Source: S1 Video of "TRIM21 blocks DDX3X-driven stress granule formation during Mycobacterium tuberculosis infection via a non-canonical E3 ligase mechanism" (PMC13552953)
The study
The authors ask what the protein TRIM21, an E3 ubiquitin ligase, does in host cells during Mycobacterium tuberculosis infection. Part of the work uses uninfected cultured cells to examine how TRIM21 and a partner protein, DDX3X, behave in condensates.

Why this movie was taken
It is a fluorescence recovery after photobleaching (FRAP) test of TRIM21 alone. Living human 293T (HEK293T) cells express TRIM21 fused to EGFP (green; brightness reports the amount of unbleached tagged protein). The caption calls the green bodies droplets. A circular region is bleached with high laser power, then filmed at low power (488 nm, Zeiss confocal, 63x oil objective). Single panel. Two red circles, numbered 1 and 2, are drawn on the image: 1 surrounds a green body and 2 a dark area. They are probably the bleached region and a background region, but the paper does not say. No clock or scale bar is visible; the frame interval is not stated. The file has many repeated frames (about 53 distinct of 424).

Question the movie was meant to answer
After bleaching, does the TRIM21-EGFP signal in the droplet change over time, and if so how fast and how far?

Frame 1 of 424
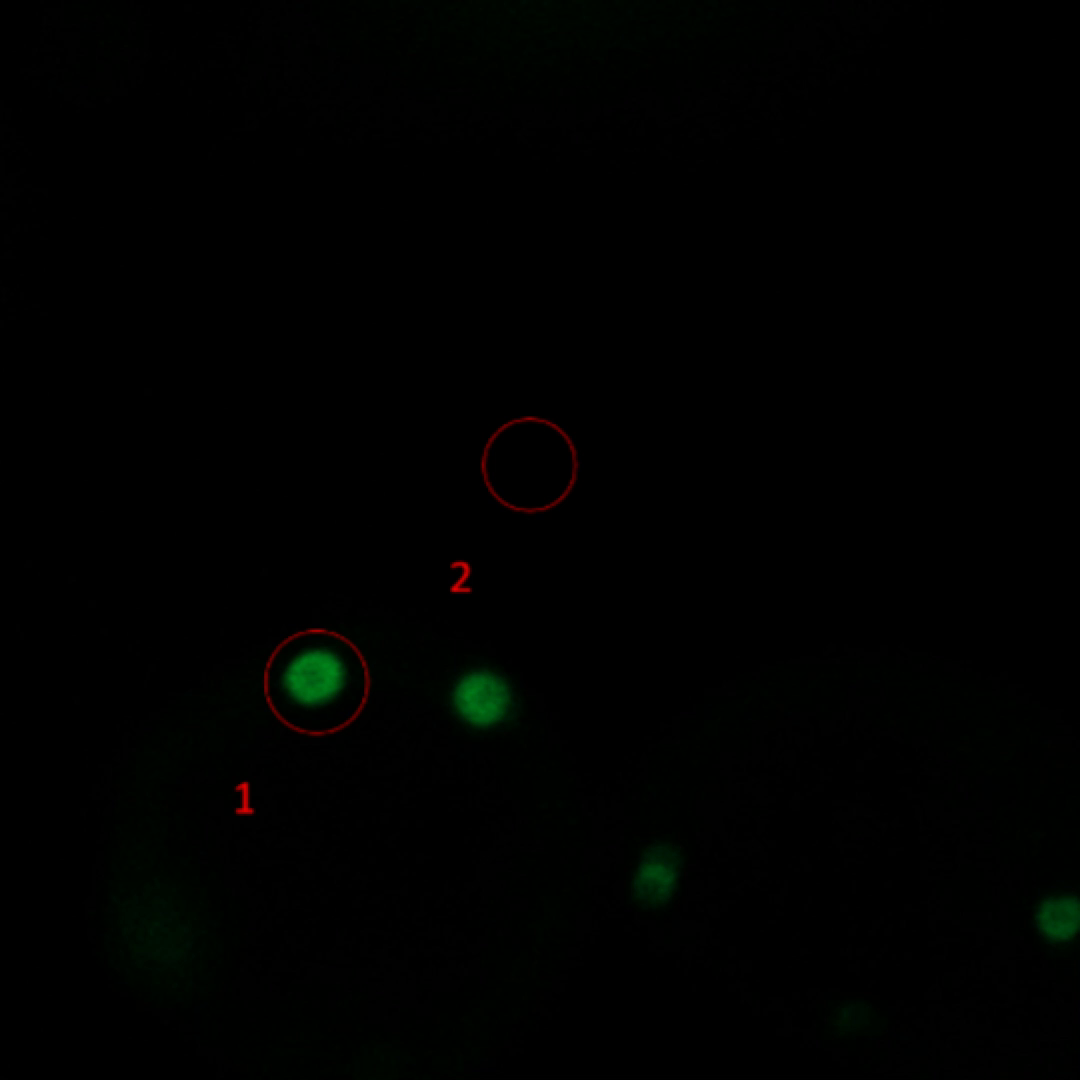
TRIM21-EGFP in these 293T cells is concentrated into a few compact, rounded bodies, with very little signal in the faint cytosolic haze around them. The haze outlines two cells, each a thin ring of cytoplasm around a dark centre that is probably the nucleus. TRIM21 is a mainly cytosolic E3 ligase and antibody receptor: its RING domain recruits ubiquitin-charged E2 enzymes, its coiled-coil forms dimers and its PRYSPRY domain binds antibody Fc. Other work shows that clustering TRIM21 activates it (PMC12647892), so gathering it into bodies could affect its activity, although overexpression alone may also favour assembly.

The body in circle 1 shines as strongly as any in the field, so its TRIM21-EGFP appears unbleached and this is probably the pre-bleach state. Its neighbour is nearly circular, which fits a liquid droplet shaped by surface tension; the circle 1 body is slightly oval, about 15% longer than wide, so a soft body squeezed in the narrow cytoplasm, a gel or a solid aggregate would also fit. Shape alone cannot show whether molecules move.

Bleaching will destroy the fluorophore without removing the protein, so returning signal would report unbleached TRIM21 moving in. Circle 1 encloses the entire body; if all of it is bleached, replacement must come from outside, across the droplet boundary. The sparse dilute pool could limit that supply, so slow recovery would not by itself prove a rigid interior. The neighbour lies in the same ring of cytoplasm and may share that pool, so the elongated body and the body at the field edge, both in the next cell, are the more independent controls for imaging fade and focus drift.

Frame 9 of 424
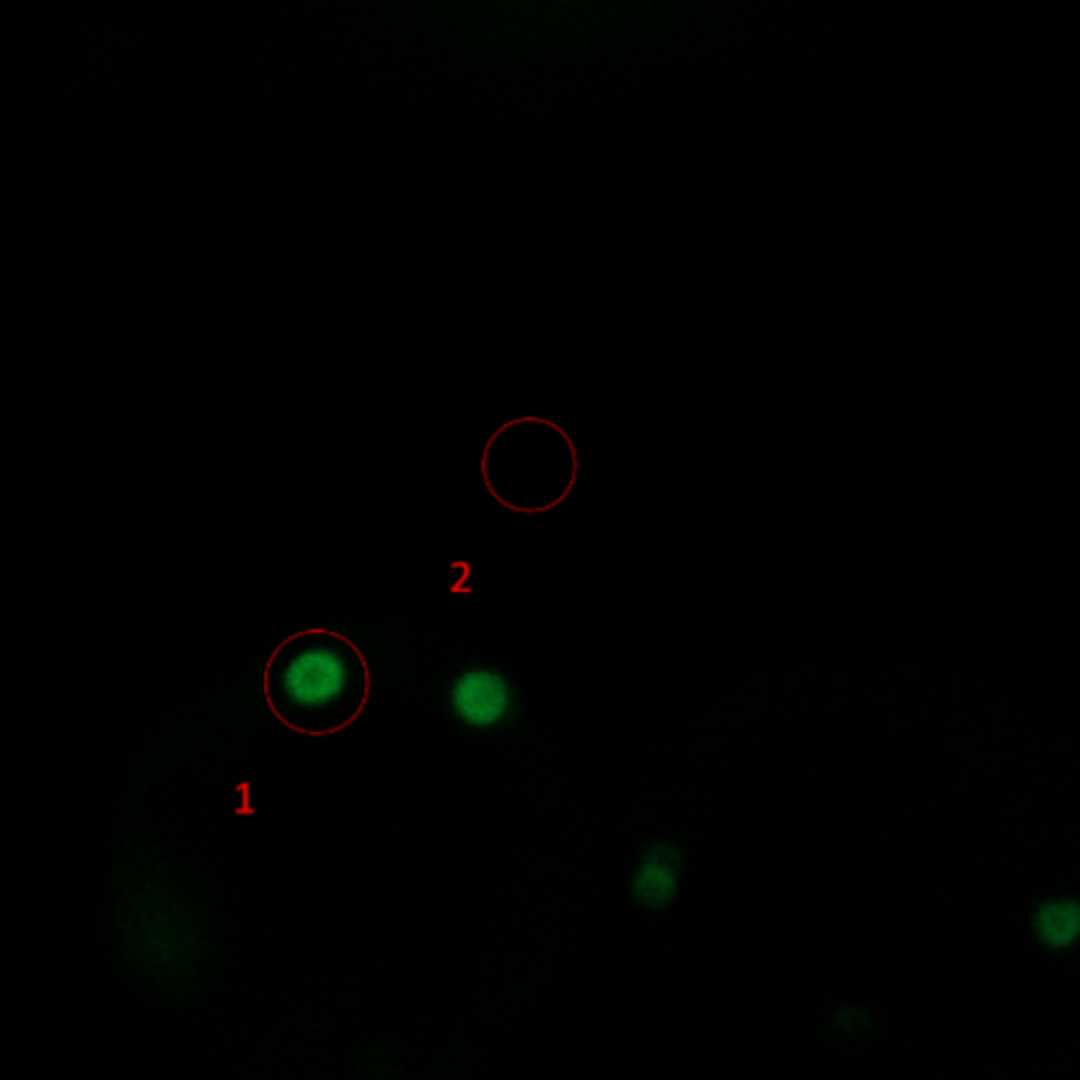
TRIM21-EGFP stays concentrated in the same bodies, and the one in circle 1 is about as bright as before, so this still looks like the pre-bleach baseline. Its neighbour has not faded noticeably either, so the low-power imaging has cost little signal so far. A steady total says nothing yet about exchange: molecules could be entering and leaving in balance, or not moving at all.

The body at the edge of the field shifts slightly while the circle 1 body stays put, so this is probably local jostling in the cytoplasm rather than stage drift. The centre of the circle 1 body is dimmer than its rim by about a sixth, and was so in the first frame too. The droplet therefore has this internal structure before any bleaching, although one optical plane cannot say whether it is a true TRIM21-poor core. It is a baseline to hold any later rim-to-centre pattern against. The elongated body resolves more clearly into a brighter and a dimmer lobe. These may be two bodies touching or overlapping in depth; nothing here shows them fusing.

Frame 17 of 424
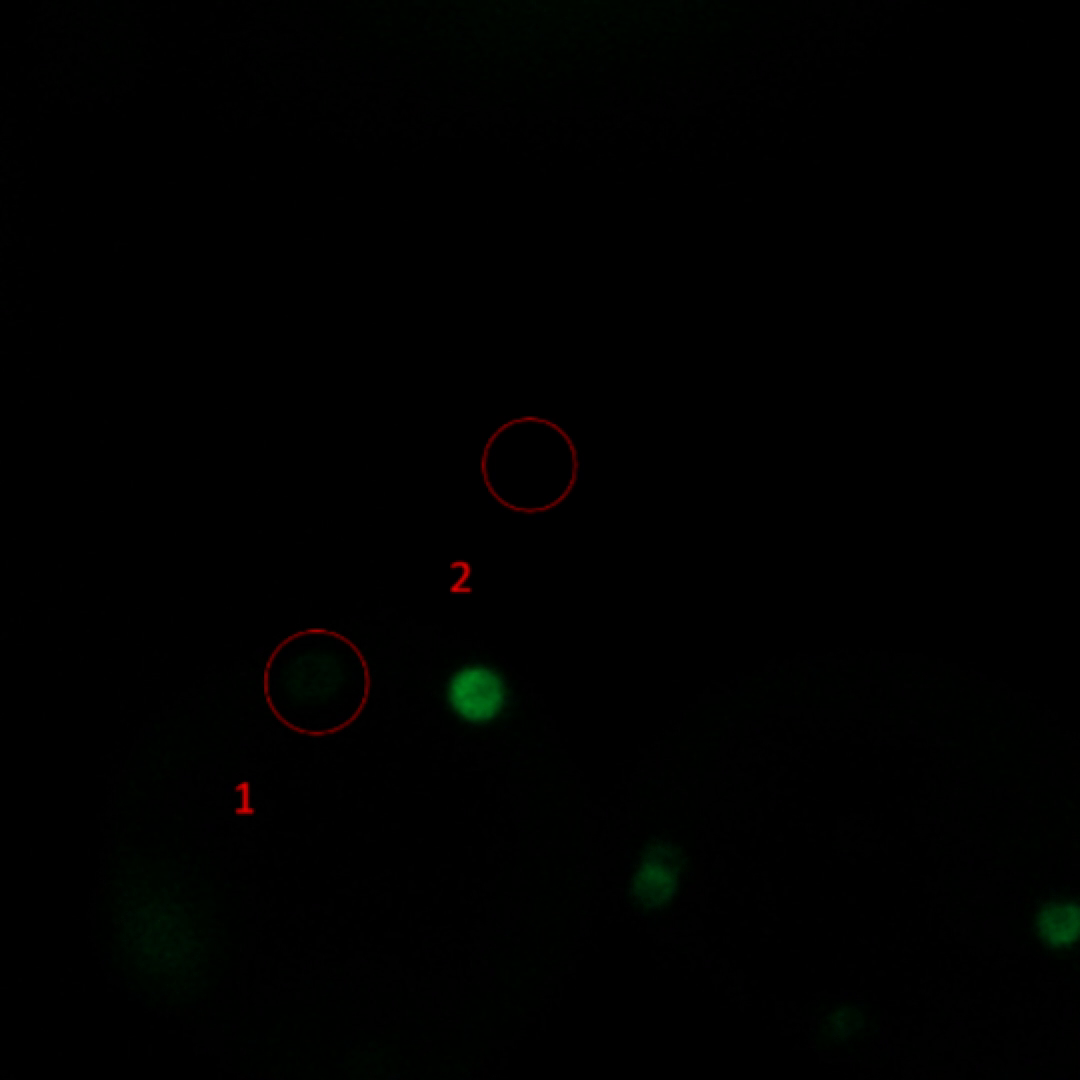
The laser has now bleached about nine tenths of the TRIM21-EGFP signal in the circle 1 body, while its neighbour stays bright. This confirms circle 1 as the bleached region. The protein itself has probably not left: a faint remnant still fills the body's former outline at the same place and size, so the droplet most likely persists with its fluorophores destroyed.

The cytosolic haze of this cell also dims, most on the side of the ring nearest the bleach, while the next cell's haze changes little. Dilute TRIM21-EGFP was therefore probably bleached as well, so the pool that must refill the droplet starts out partly depleted.

Because the whole body went dark, no large bright reservoir remains inside to mix with the bleached part. Any substantial recovery must come mainly from TRIM21 entering from the cytosol. Mixing inside could still leave a trace: if it is slow, fresh signal should build up at the rim and creep inward, a pattern used elsewhere to measure diffusion inside fully bleached condensates (PMC8580480). No bright rim marks entry yet, and one frame cannot separate incomplete bleaching from a little early arrival.

The neighbour has shifted slightly without obvious dimming, so the loss is local rather than general fading or defocus.

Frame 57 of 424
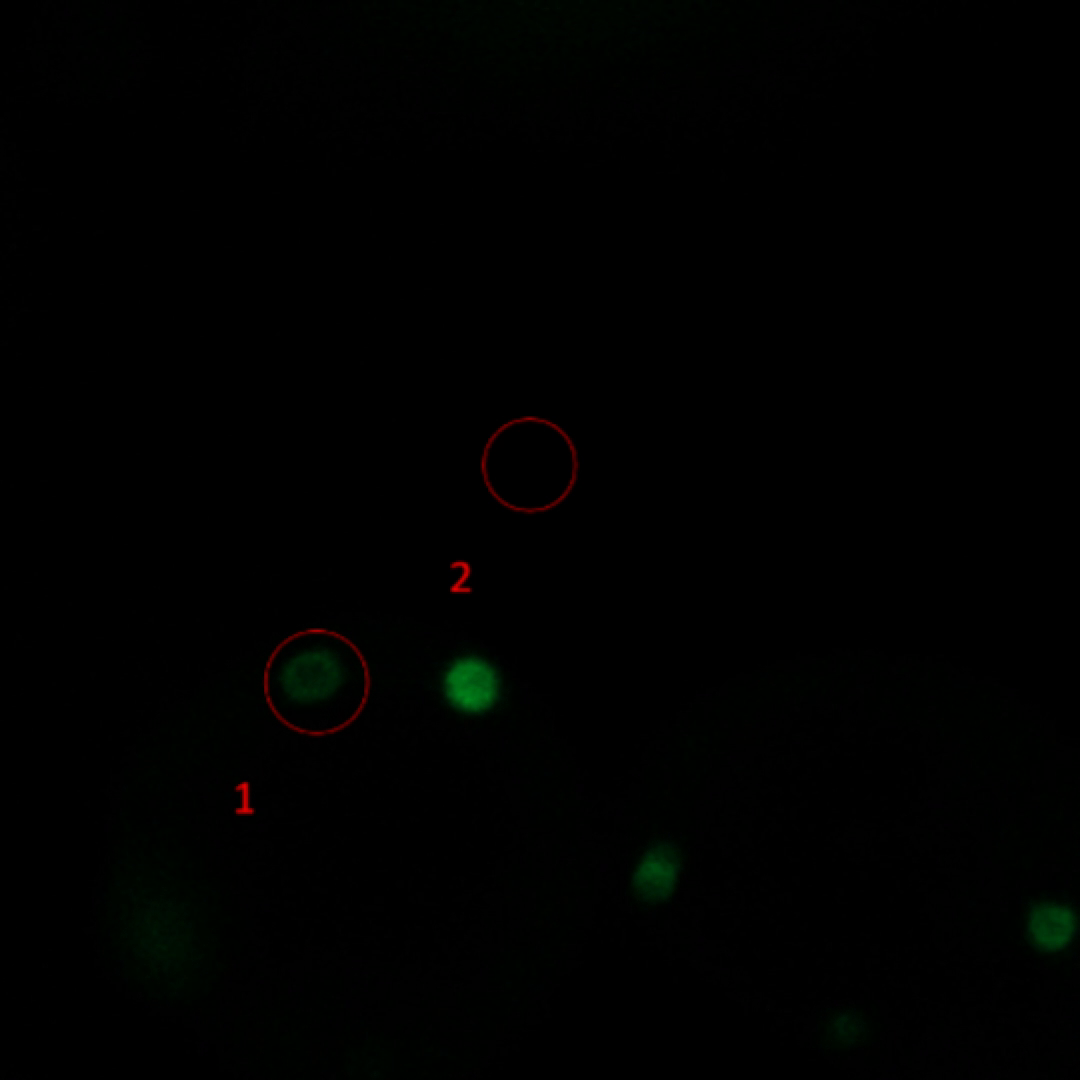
The bleached droplet is regaining TRIM21-EGFP: its signal climbs without a sudden jump, fastest in the first steps after the bleach, and reaches about a quarter of its starting level, far below its bright neighbour. The droplet keeps its place and size, so fluorescent TRIM21 is probably exchanging with bleached copies inside an existing body rather than building a new one. At least some TRIM21 therefore appears mobile. Some EGFP can also recover from a reversible dark state, usually early, but the continued rise makes that unlikely to explain everything.

The outermost edge has recovered slightly further than the rest, which would fit TRIM21 entering across the surface. Inside it, centre and rim have regained the same share of their starting signal, so the dim centre now visible is the droplet's own pre-bleach pattern rather than a lag in filling.

The neighbour stays bright, so focus or laser changes across the field do not explain the gain. The pace may reflect the sparse cytosolic supply, slow binding or slow passage across the droplet surface; this interval cannot separate them, and no plateau is evident yet.

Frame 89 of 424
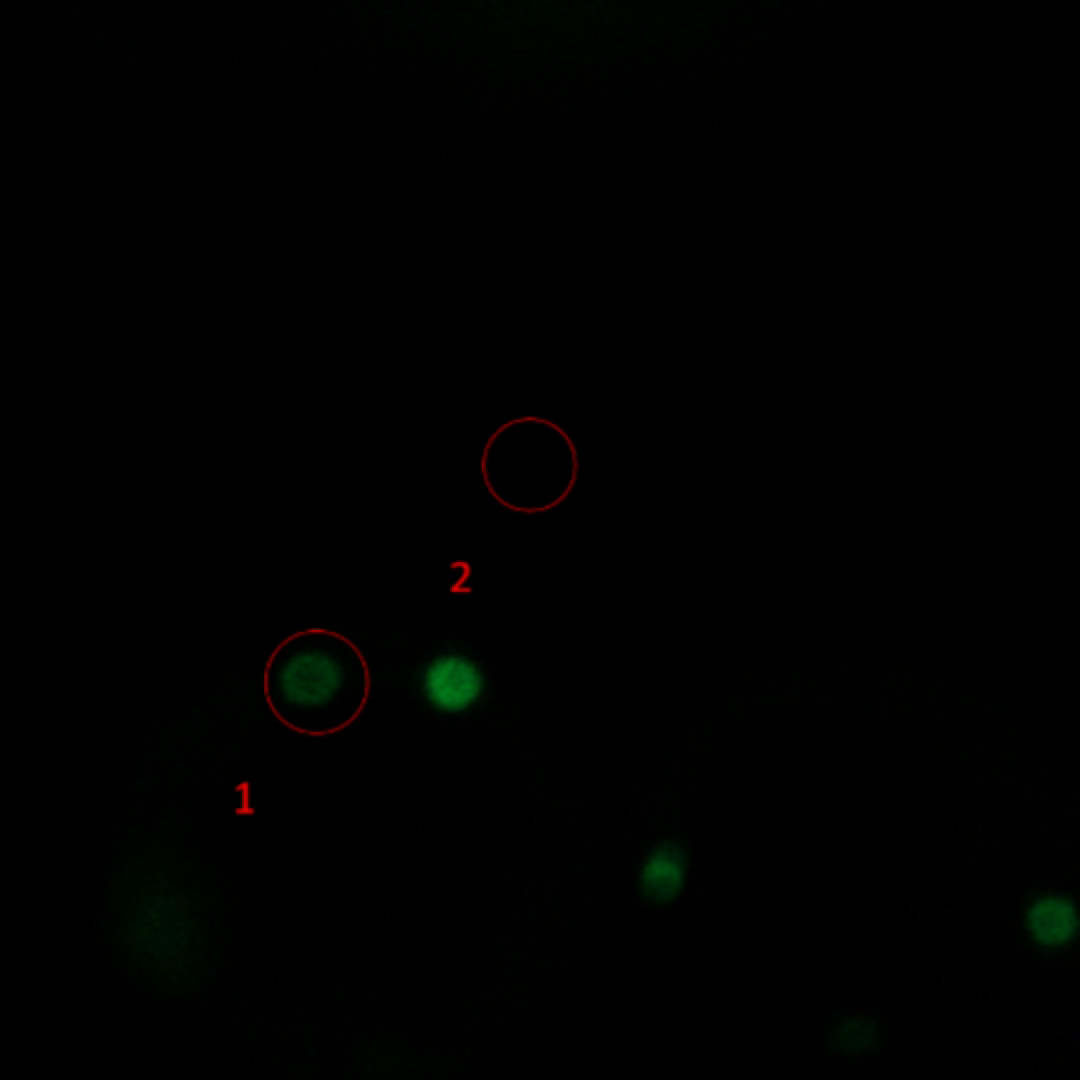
The bleached droplet keeps taking in fluorescent TRIM21-EGFP. Its signal rises slowly through this interval to a little over a third of its starting level, with no clear plateau, and remains well below its neighbour's, so exchange with the cytosol is continuing but is far from complete. Centre and rim fill in step: the contrast between them is unchanged and equals that before the bleach. Incoming TRIM21 therefore reaches the interior about as fast as it arrives. In models of fully bleached droplets, such even filling means that mixing inside is fast compared with supply or passage across the surface (PMC11424094). Molecules entering from above and below the focal plane could hide a modest lag.

The bright neighbour drifts toward the bleached droplet but never touches it, so the gain does not come from fusion. Both lie in the same ring of cytoplasm, so the neighbour probably releases some fluorescent TRIM21 and takes up bleached copies. That makes it a less independent control than the bodies in the next cell, though it shows no clear loss here.

The elongated body stays two-lobed instead of rounding up, which fits either overlapping droplets or very slow coalescence.

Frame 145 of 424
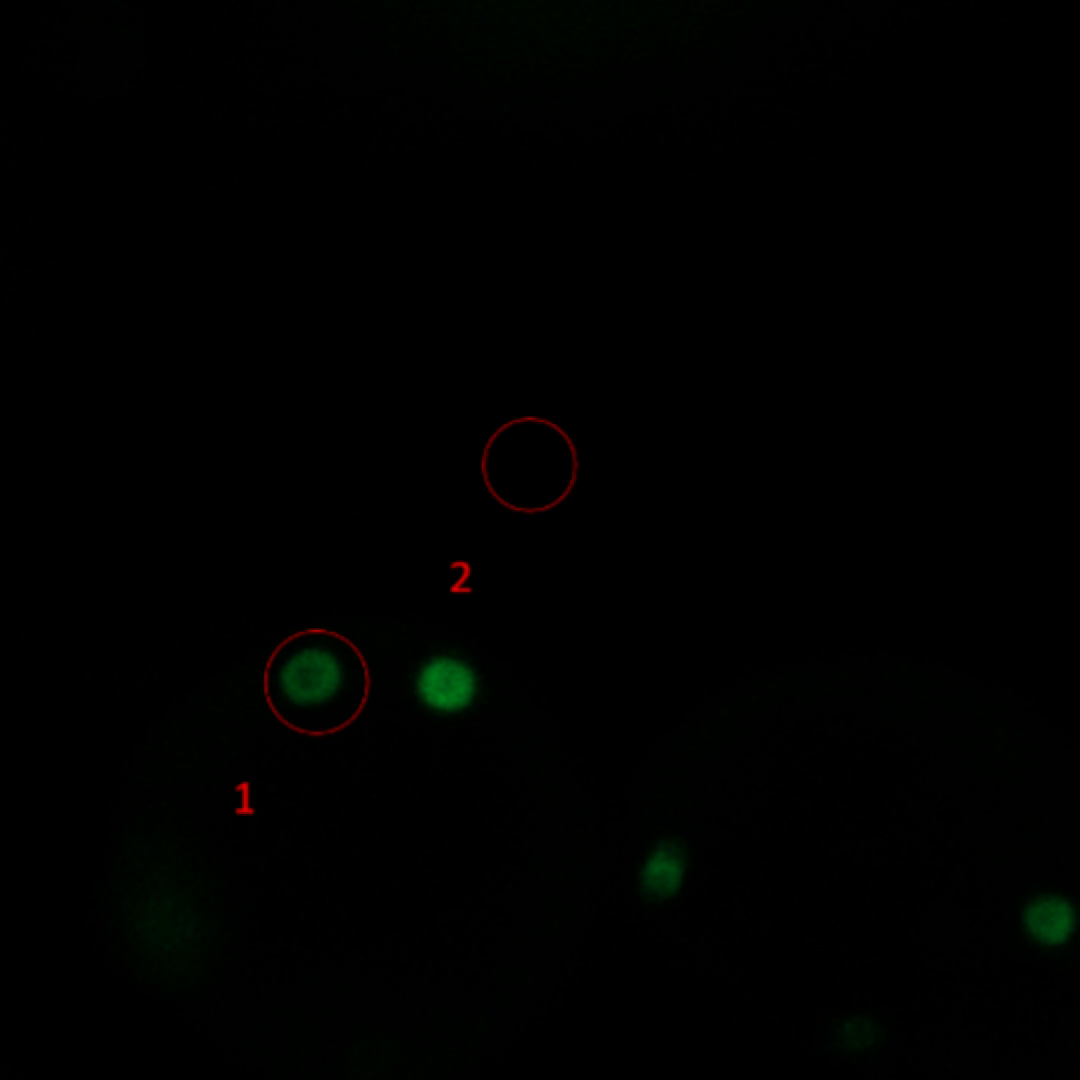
The bleached droplet goes on gaining fluorescent TRIM21-EGFP in small, steady steps, with no clear plateau, reaching about half its starting level while still dimmer than its neighbour. It has not visibly grown, which favours exchange of bleached for unbleached copies over net addition of protein. The slow pace is understandable for a whole-droplet bleach: if TRIM21 is far more concentrated inside than in the cytosol, the thin dilute pool must turn over many times to replace the droplet's contents, even if molecules move freely inside.

The centre remains dimmer than the rim by the same proportion as before the bleach, so the interior is still filling evenly and slow inward mixing is not what holds recovery back. The dim centre is better read as structure.

The neighbour drifts a little closer, still separate, without clear dimming. Because the two share a cell, the bleach removed part of that cell's fluorescent TRIM21, and recovery could stop below the starting level even if every molecule is mobile. In that case, though, the neighbour should fade toward the same fraction, which it is not doing.

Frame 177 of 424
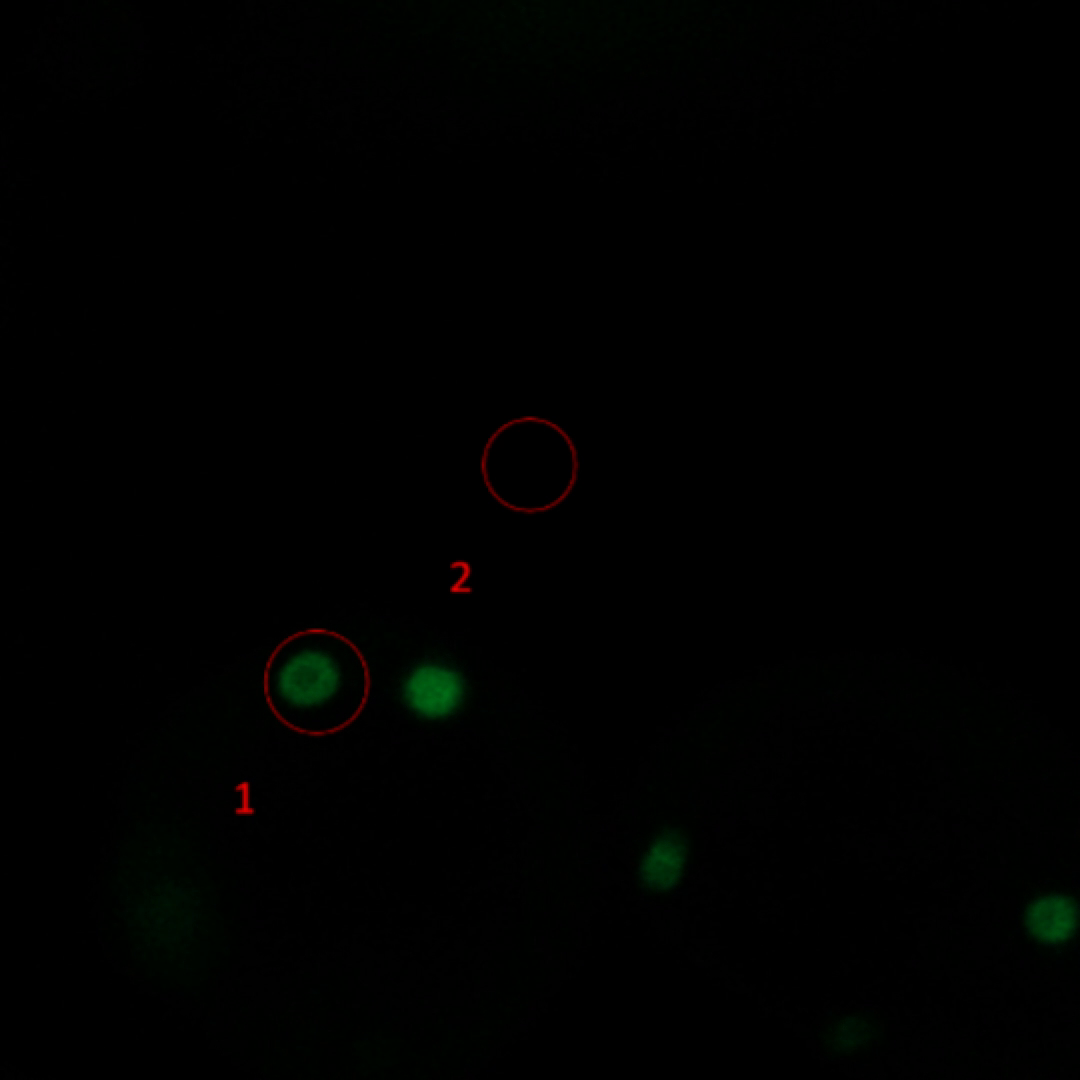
The bleached droplet's recovery has slowed: over this interval its TRIM21-EGFP signal rises only a little, to somewhat over half its starting level, and it stays dimmer than its neighbour. Exchange may be nearing balance as fluorescent and bleached copies mix through the shared pool, or it may simply be continuing too slowly to see over so few steps. It is too early to call this a plateau or to assign the missing signal to immobile TRIM21.

The dim centre persists as a rounded core inside a brighter shell, easier to see as the droplet brightens but no deeper, in proportion, than before the bleach. The unbleached droplet at the edge of the field also shows a faintly dim middle at times, so I favour a TRIM21-poor core over slow inward mixing.

The neighbour moves closer but remains separate, and dims by about a tenth while its own centre-to-rim contrast flattens. That combination points to a focus shift more than to loss of fluorescent TRIM21 to the shared pool or imaging fade.

